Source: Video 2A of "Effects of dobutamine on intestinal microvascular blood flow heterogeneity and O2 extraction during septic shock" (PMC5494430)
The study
The authors induce fecal peritonitis in anaesthetised, ventilated female Landrace pigs, then resuscitate them with fluids and norepinephrine plus either a fixed low dose of dobutamine or placebo. They film small vessels of the gut and under the tongue at set times and take blood samples alongside.

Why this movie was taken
It is an example of intestinal microcirculation at "time of shock", when hypotension had not responded to fluids and the norepinephrine dose had been stable for at least 30 min, before dobutamine or placebo began. It was filmed with a hand-held sidestream dark-field (SDF) camera applied directly to the gut; the view appears to be jejunal villi, reached through a jejunostomy. There is no added dye: in SDF imaging, red blood cells look dark on a paler tissue background. Single greyscale panel. Sequences were recorded as 20 s clips; the frame interval and scale of this file are not given. The paper does not say how 2A differs from 2B.

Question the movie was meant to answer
What is the blood flow like in the small vessels of the intestine at this stage, and is it the same everywhere in the field?

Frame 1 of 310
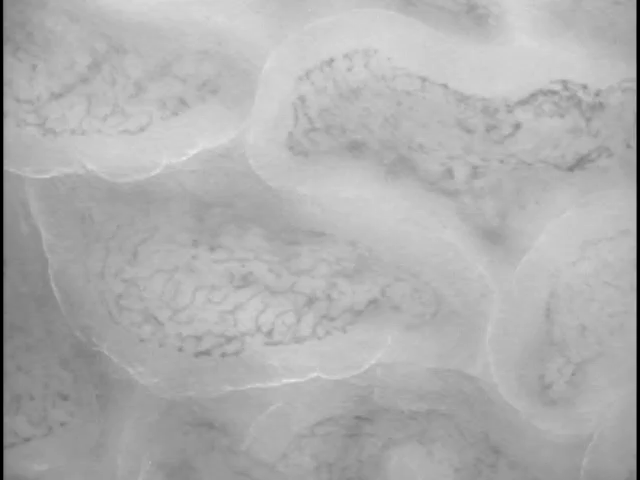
These are jejunal villi, each a finger or leaf of mucosa with a pale, vessel-free rim of absorptive epithelium around a core of lamina propria. Just beneath that epithelium lies a capillary mesh, visible only where haemoglobin in red cells absorbs the light, so an empty or plasma-only capillary would vanish. Normally an arteriole carries blood toward the villus tip, the mesh spreads it under the enterocytes to deliver oxygen and collect nutrients, and venules drain it. Because arteriole and venule run close together, oxygen can probably shunt between them, leaving the tip vulnerable when flow slows.

In this septic pig, hypotension persists despite fluids, and norepinephrine supports pressure. The clip asks whether that pressure becomes capillary flow, and whether every villus gets its share, before dobutamine or placebo starts.

Red cells still occupy much of the mesh: the central villus shows a branching, largely connected network, so its capillaries have not emptied wholesale. Filling looks uneven, with darker, patchy segments along the edge of the neighbouring elongated villus and faint vessels in others, though depth and focus could explain some of that. Filled is not the same as flowing; a stalled capillary looks equally dark, so only the coming frames can show perfusion.

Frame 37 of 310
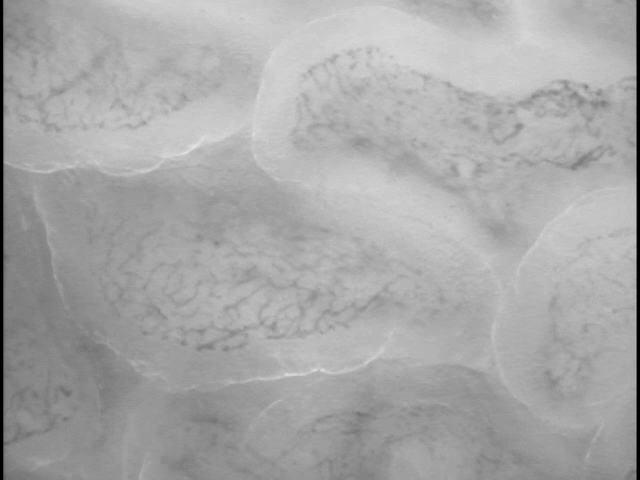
The central villus keeps its capillaries full, but its red cells do not appear to move. The tissue swings sideways and back within the first third of the interval, then shifts a little the other way; once that motion is discounted, the same dark and pale stretches stay fixed along the same branches, and the vessels flicker no more than the tissue between them. Steady inflow usually brings passing red cells and plasma gaps, so a fixed pattern favours stalled columns. A column packed evenly enough to hide its own movement remains possible.

The villus past the central one's narrow end differs. Its margin and upright vessel change from frame to frame, with darker and paler stretches shifting along parts of them, probably slow red cells, although vessels sliding at another depth could add to that. The villus beside the elongated one's tip also flickers weakly along its vessels. Unequal flow between villi is therefore already likely. The slight loss of contrast late in the interval is shared by tissue and vessels and probably optical.

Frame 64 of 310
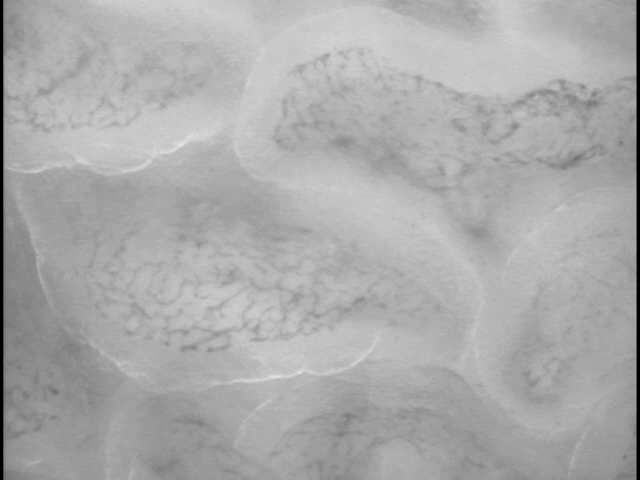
The mucosa holds nearly still for about the first half of this interval and then slides steadily, while its capillary filling stays essentially the same. The tip of the elongated villus travels farther than its other end, so its core lengthens slightly. Breathing, intestinal smooth-muscle activity or drag from the probe could each do that, and the frames do not separate them.

The central villus still looks stagnant. Its branches and loops can be matched throughout, and small breaks along its capillaries ride with the tissue rather than travelling along the vessel, so they are not plasma gaps carried by flow. In the villus beside the elongated one's tip, by contrast, short capillary stretches darken and pale between consecutive frames more than the tissue around them, and along one of them the pattern advances. That is probably intermittent red-cell passage. Two villi sharing one field and one pressure therefore appear to differ in flow, not merely in filling. The clearer capillaries at the elongated villus's tip fit tilt or focus better than recruitment.

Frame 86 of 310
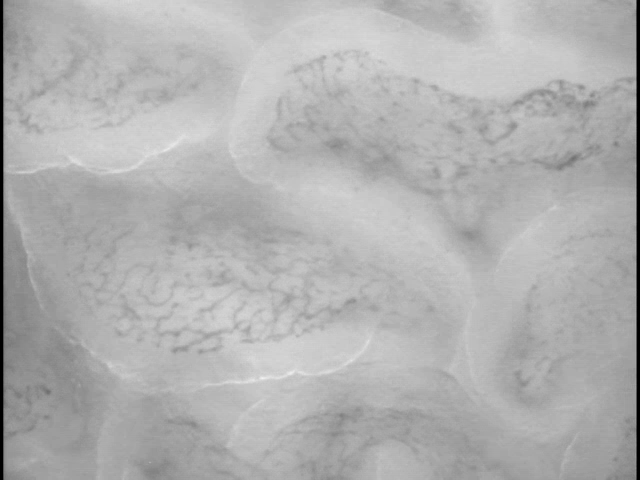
The villi are being sheared slightly, with their capillaries riding along still full. The central villus and its neighbours slide sideways, mostly early in the interval, then slow. The elongated villus's rounded tip follows, but its far end moves only about half as much, so its core lengthens a little. Uneven sliding like this suggests local tethering or probe contact in addition to any drift of the whole field; the cause remains a guess.

The movement also bears on probe pressure, which can squeeze soft villi and stop flow artificially. The central villus's loops stay filled and joined with no new blanching, yet its red-cell pattern stays locked to the vessel walls. Pressure too mild to empty capillaries can still stall them, so local compression and septic shock are both candidate causes of this standstill. The villus past the central one's narrow end shows pale and dark stretches shifting along its upright vessel and low cluster, and the villus beside the elongated one's tip keeps flickering along its capillaries. Flow is thus probably uneven across one field, although vessels sliding at another depth could imitate some of the slower shifts.

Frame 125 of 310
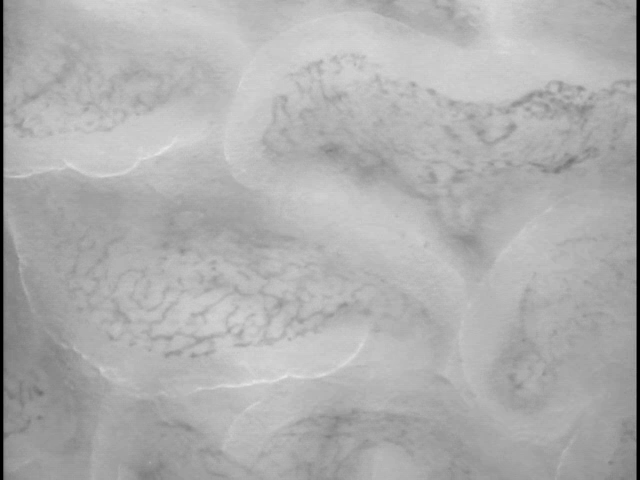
The villi hold their red cells through another stretch of small, uneven tissue movement. The central villus slides back and forth before settling slightly away from where it began, and its curved loop and joined lower branches keep not only their course but the same pattern of dark and pale stretches. Neither blanching, refilling nor red-cell passage can be seen there, so its full capillaries are best read as stalled.

The villus beside the elongated one's tip gives the opposite picture: in one of its fine capillaries, dark and pale spots step along the vessel over consecutive frames. That is probably red cells and plasma gaps passing, and it shows that this camera can catch flow in this field. The lack of any such change in the sharper central mesh is then harder to blame on the imaging.

Around the elongated villus's rounded tip, a side loop sharpens while the short capillaries at the top look more broken. In the villus past the central one's narrow end, the hook in its low cluster softens as the upright vessel becomes clearer. Such exchanges during movement probably reflect tilt or focus, although intermittent flow in a few capillaries remains possible.

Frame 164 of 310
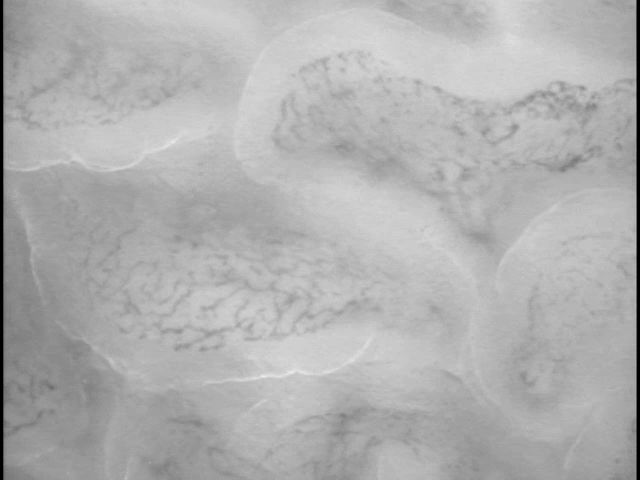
The villi are moving to and fro rather than drifting away, and their capillaries stay full through it. The central villus and its neighbours shift sideways, return about halfway, then shift again, fastest in the last few frames. The elongated villus's tip follows while its far end moves less, so its core shortens, the reverse of the earlier lengthening. Reversible strain fits a recurring push, perhaps from ventilation, arterial pulsation, gut muscle or an unsteady hand, but without a frame interval the rhythm cannot be assigned.

The villus beside the elongated one's tip shows its strongest flicker so far: short capillary stretches darken and pale repeatedly beyond what tissue motion or focus explains, probably intermittent red-cell passage. The central mesh shows none of this, though it is just as dark and moves about as much. Its loop and joined lower branches keep a fixed pattern, so tissue motion alone does not produce the flicker next door.

In the villus past the central one's narrow end, the low cluster's hook becomes crisp again while the upright vessel stays traceable, which fits focus or tilt better than lasting closure.

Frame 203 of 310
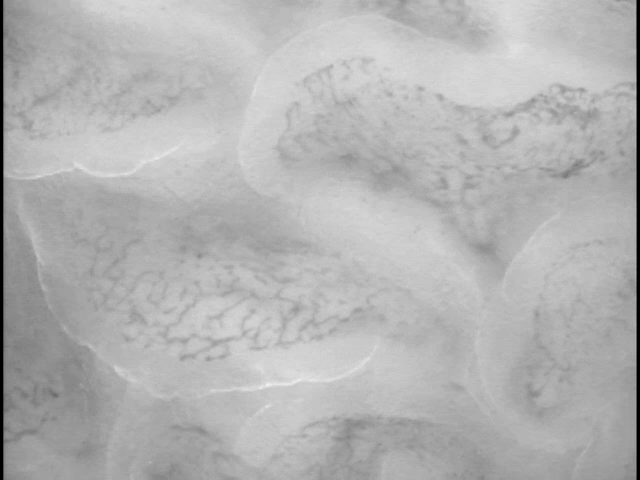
The mucosa keeps its capillaries full while the villi make a quick sideways slide at the start, creep on, then slide partly back at the end as they also shift along the other axis. The elongated villus's core shortens with the first slide and lengthens a little with the last, ending slightly shorter. That fits continuing uneven strain from tethering or contact.

The central villus again shows no red-cell movement: its branches keep the same dark and pale stretches before and after both slides. A slow creep should by now have shifted that pattern along the vessels, so standstill becomes more likely than slow flow, unless the stretches mark depth along the vessel rather than gaps between cells. The villus beside the elongated one's tip still flickers along its capillaries.

In the villus past the central one's narrow end, a marginal arch gradually becomes traceable above the upright vessel, giving its core a more continuous outline. Gradual appearance over a broad stretch is more like that margin turning into focus than a single vessel being recruited, though slow refilling could look similar. Some of that villus's pale look was therefore probably optical, even though weak flicker along its vessels suggests some flow.

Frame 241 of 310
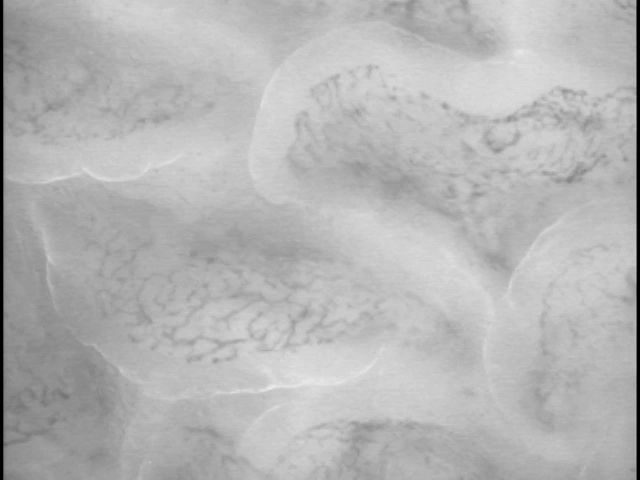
The villi hold nearly still for most of this interval, then slide together diagonally in the last few frames, a slide still under way as the interval ends. The quiet stretch is the fairest test of flow so far, because little tissue movement competes with red-cell movement.

The central villus fails that test. Frame after frame its loop and joined branches keep the same dark and pale stretches, with no flicker beyond that of the tissue between vessels. Its capillaries are full but probably stalled. In the villus past the central one's narrow end, small dark beads along the marginal arch and the thinner vessel below it change from frame to frame, and the lower part of the upright vessel looks broken for several frames before becoming traceable again. The villus beside the elongated one's tip flickers too. Because the field is nearly at rest, sparse, intermittent red-cell passage is a better explanation than tilt for most of this, although a small focus change could break the upright vessel.

In sepsis generally, stopped capillaries lie close to perfused ones (PMC3224481); this field probably shows that pattern between villi. During the late slide the elongated villus's core shortens.

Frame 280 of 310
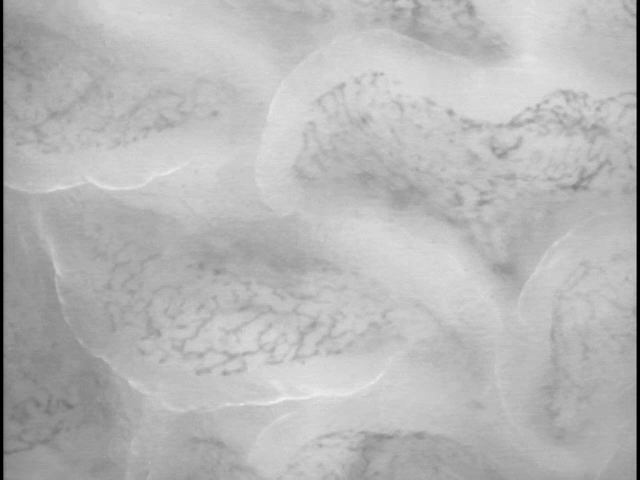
The diagonal slide finishes within a few frames, and the villi then sway back and forth with a further slow drift. The far end of the elongated villus again moves least, so its core shortens to its shortest yet about three-quarters through the interval, then recovers partly.

The central villus comes through this movement with its red cells still in place: its lower branches stay joined, the softer loop keeps its course, and no dark or pale stretch travels along a vessel. The villus past the central one's narrow end is now better in view along its arch and upright vessel, and darker and paler stretches shift along the upright vessel and low cluster, probably slow red-cell columns, although a vessel sliding at another depth could add to that. Its low cluster clears early and then softens, which fits tilt or focus. In the villus beside the elongated one's tip, capillaries go on flickering.

The small ring in the elongated villus alternates between a closed loop and a broken hook without a gap travelling into a neighbouring segment, so flow cannot be inferred there. The contrast between a still central mesh and changing neighbours persists.

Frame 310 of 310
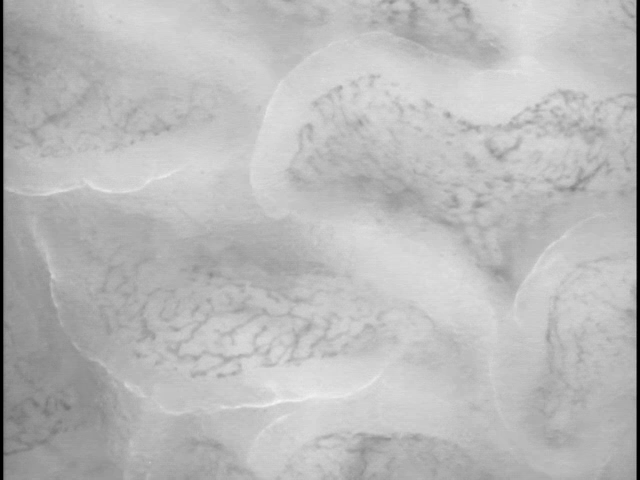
The villi finish the clip with their capillary mesh still holding red cells. The tissue sways slightly; the elongated villus's tip slides back relative to its almost stationary far end, so its core lengthens a little but stays shorter than at the start. At that tip, a side loop sharpens as the short capillaries above it look more broken, an exchange seen earlier, which favours tilt or focus over new recruitment.

Flow remains uneven. In the villus past the central one's narrow end, dark and pale stretches shift along the upright vessel and low cluster below the returning arch, and in the villus beside the elongated one's tip a pale gap moves along a short capillary. These are probably slow or intermittent red cells. The central villus keeps its joined lower branches and shows no such movement.

In this shocked pig, then, norepinephrine-supported pressure has left the sampled mucosa full of red cells but has not secured flow in every villus. Oxygen delivery depends on red-cell flux, so the central villus's enterocytes may be short of oxygen despite their well-filled mesh. Whether shock or local probe pressure stalled it, this clip cannot say.

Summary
Each jejunal villus carries an absorptive epithelium over a subepithelial capillary mesh. Red cells moving through that mesh deliver oxygen, and SDF shows the mesh only where haemoglobin is present. In this septic pig, on norepinephrine, the central villus keeps a branching, joined and dark network from frame 1 to frame 310 (about 20 s if the file holds the whole clip; the frame interval is not given), but no red cell or plasma gap moves along it. Capillaries in the villus past its narrow end, and in the villus beside the elongated one's tip, change from frame to frame and in places show patterns travelling along a vessel. No villus blanches lastingly.

The tissue moves too. Villi swing early, slide from about frame 50, sway, slide quickly near frame 165, lie nearly still for frames 205–236, then slide diagonally. The elongated villus's tip moves more than its far end, so its core lengthens to about frame 115 and is shortest near 271. Ventilation, gut muscle, pulsation or probe contact could each contribute. Some vessels fade and return during movement, probably through focus or tilt.

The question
Flow is probably not the same everywhere. With tissue motion, strain and focus change discounted, the central villus's capillaries flicker no more than the tissue between them in any stretch of the clip (vessel-to-tissue ratio 0.95–1.06), and none of its capillary segments shows travelling red cells. Its dark and pale stretches stay put throughout. The ratio reaches 1.05–1.3 in the villus past its narrow end and 1.1–1.65 in the villus beside the elongated one's tip. In the elongated villus it is near 1 at the lower tip and up to about 1.26 along the margins. In two other villus clips from this study, 1A and 3A, most capillaries sampled score 1.5–2 and travelling cells are plain in some, so the same method does detect flow when it is obvious. The best reading is a mucosa full of red cells, stalled in the central villus and slow or intermittent in some neighbours. In sepsis generally, stopped capillaries lie close to perfused ones (PMC3224481).

The limits are real. An evenly packed moving column could look still, vessels sliding at another depth could imitate slow flow, and the camera itself can stall a villus by pressing on it. This is one field in one animal, and without a scale or frame interval no speed can be given.

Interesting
1. The central villus is the best filled and sharpest, yet the most still. Red cells may pack where outflow is blocked or driving pressure is lost, so vessel density alone would overrate its oxygen supply. Confidence in no detectable movement is high, in true standstill moderate, and in the cause low. Test: lift and reapply the probe, and follow labelled plasma and red cells together.

2. The villus beside the elongated one's tip flickers most (frames 126–164), as sparse red cells passing through thin capillaries would. Confidence in red-cell movement is moderate. Test: motion-stabilised space-time plots at a faster frame rate, repeated after dobutamine or placebo.

3. The elongated villus's core changes length while its far end moves least. Villus smooth muscle might be contracting, but the whole field is sheared, with least motion near that end, so passive tethering or probe drag is likelier. Confidence that it deforms is moderate; in the cause, low. Test: pause ventilation, vary probe pressure, or relax smooth muscle locally.

